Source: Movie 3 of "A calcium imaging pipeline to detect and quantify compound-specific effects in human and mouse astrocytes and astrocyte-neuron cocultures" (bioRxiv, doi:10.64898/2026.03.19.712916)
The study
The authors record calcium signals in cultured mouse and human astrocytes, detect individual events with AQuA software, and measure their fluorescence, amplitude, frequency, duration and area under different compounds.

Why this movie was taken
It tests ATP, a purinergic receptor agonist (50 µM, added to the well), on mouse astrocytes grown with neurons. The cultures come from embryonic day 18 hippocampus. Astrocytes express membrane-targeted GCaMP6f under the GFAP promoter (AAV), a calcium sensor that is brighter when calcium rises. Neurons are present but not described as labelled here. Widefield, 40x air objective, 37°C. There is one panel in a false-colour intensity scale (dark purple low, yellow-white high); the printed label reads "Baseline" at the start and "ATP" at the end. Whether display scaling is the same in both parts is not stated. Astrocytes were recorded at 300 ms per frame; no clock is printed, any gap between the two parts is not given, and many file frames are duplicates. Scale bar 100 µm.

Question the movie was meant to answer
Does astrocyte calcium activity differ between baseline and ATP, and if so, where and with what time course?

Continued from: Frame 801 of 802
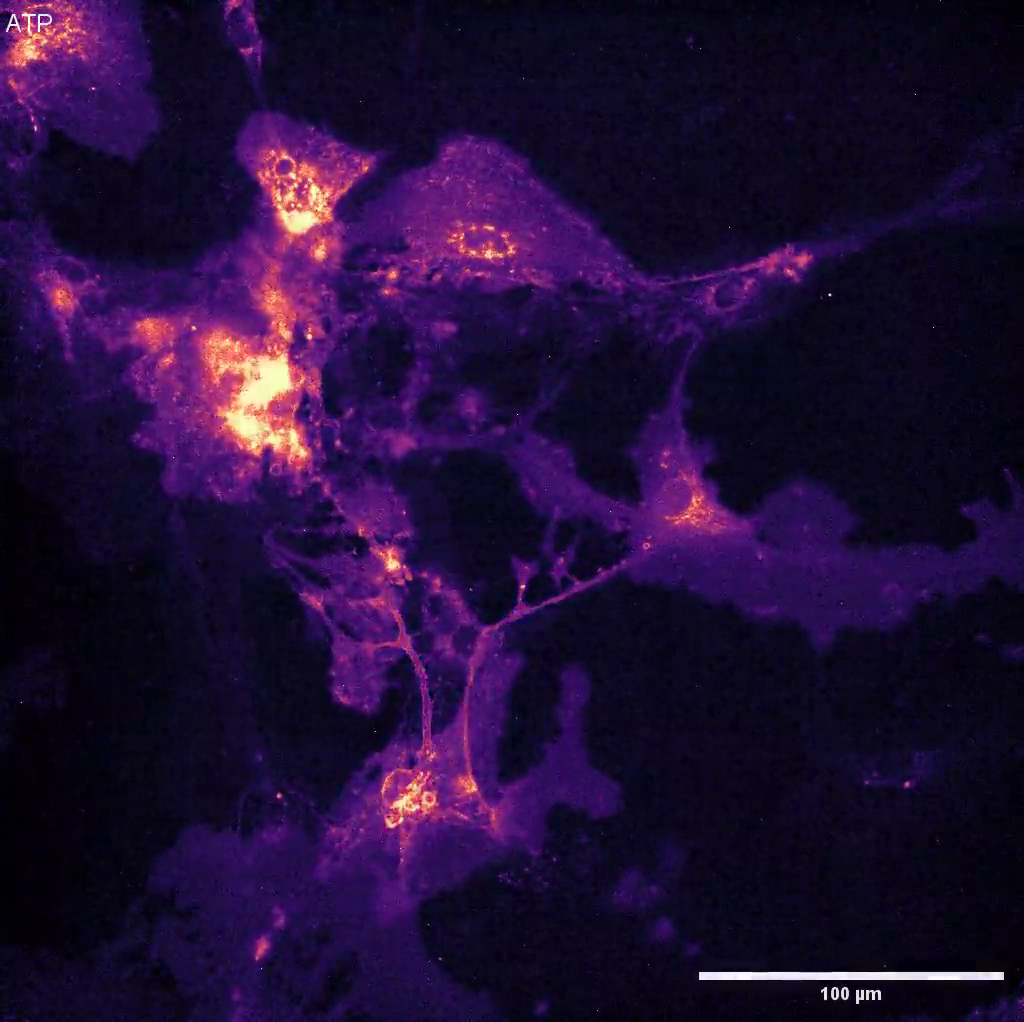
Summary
Astrocytes signal through calcium released from the endoplasmic reticulum or admitted across the membrane, then cleared by pumps; GFAP-driven GCaMP6f reports it. Times are file frames, since duplicates and an unknown gap prevent conversion to seconds.

At baseline (frames 1-401), events were local and asynchronous: patches sweeping parts of flat sheets, and waves along thin processes. One area of the lower sheet fired roughly every 80 file frames. Some waves stopped at junctions; others ignited a neighbouring compartment (305). The ATP recording began with a non-calcium glow (403) and then the lower sheet's usual wave (405-419). Between 425 and 427 separated cells rose together, and by 431 calcium had filled nearly every visible astrocyte. This fits ATP driving P2Y receptors and IP3-dependent release, perhaps with P2X entry. In cultured human fetal astrocytes P2Y receptors carry the whole ATP response (PMC5601250); no receptor was tested here. Calcium fell first in thin lamellae, steeply and then slowly. Sheets became quiet, but several compartments oscillated to the end: one connecting process, the lower sheet's perinuclear region and part of the bright cluster. Cell outlines were unchanged.

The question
The movie answers largely. Activity clearly differs: scattered baseline events give way to one network-wide transient. Its unmistakable onset lies between 425 and 427 in the upper-left, vacuolated, upper and right-hand cells. The central lamella and upper part of the lower sheet follow by 429, the tab and rest of the lower sheet by 431. Decay is steep to about 450, then slow to 801. An earlier wave in one process (421-425) repeats a baseline event and need not be a drug effect. Cells that stay dim at 427 exclude a display change.

In the paper's other ATP movies, a mouse astrocyte without neurons also rises at 427 and human astrocytes at 421-425. The delay therefore probably reflects when ATP entered the well, not slow cells, and the mouse astrocyte response does not need neurons. True latency and peak remain unknown because addition time is not given and bright cells saturate. One field without a vehicle control cannot exclude an addition artefact.

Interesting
1. After ATP, neighbouring compartments oscillate with separate timing. The process joining the central group to the lower sheet peaks about 17 times between 601 and 801, the lower sheet's perinuclear region about 13 and the bright cluster's extension about 18, while cell-free background is steady. The cycling is clear; they may be local IP3-receptor oscillators, and baseline showed only isolated events there. Its link to ATP is likely but uncertain. Test with vehicle, ATP washout, IP3-receptor block and calcium-free medium.

2. Late in the movie (735-801), the process and the perinuclear region pulse nearly in step, with the process's upper end leading. A junction that stopped a baseline wave (155) may now pass signals. Confidence is moderate to low, from five or six cycles. Test with local IP3 uncaging in the process before and after ATP.

3. Regions around several nuclei look brighter at 801 than before the response (411), notably in the upper and lower sheets. The lower sheet's pulsing shows that calcium contributes there; elsewhere sensor-loaded membrane or changed scaling could explain it. Test with a ratiometric sensor and fixed scaling.

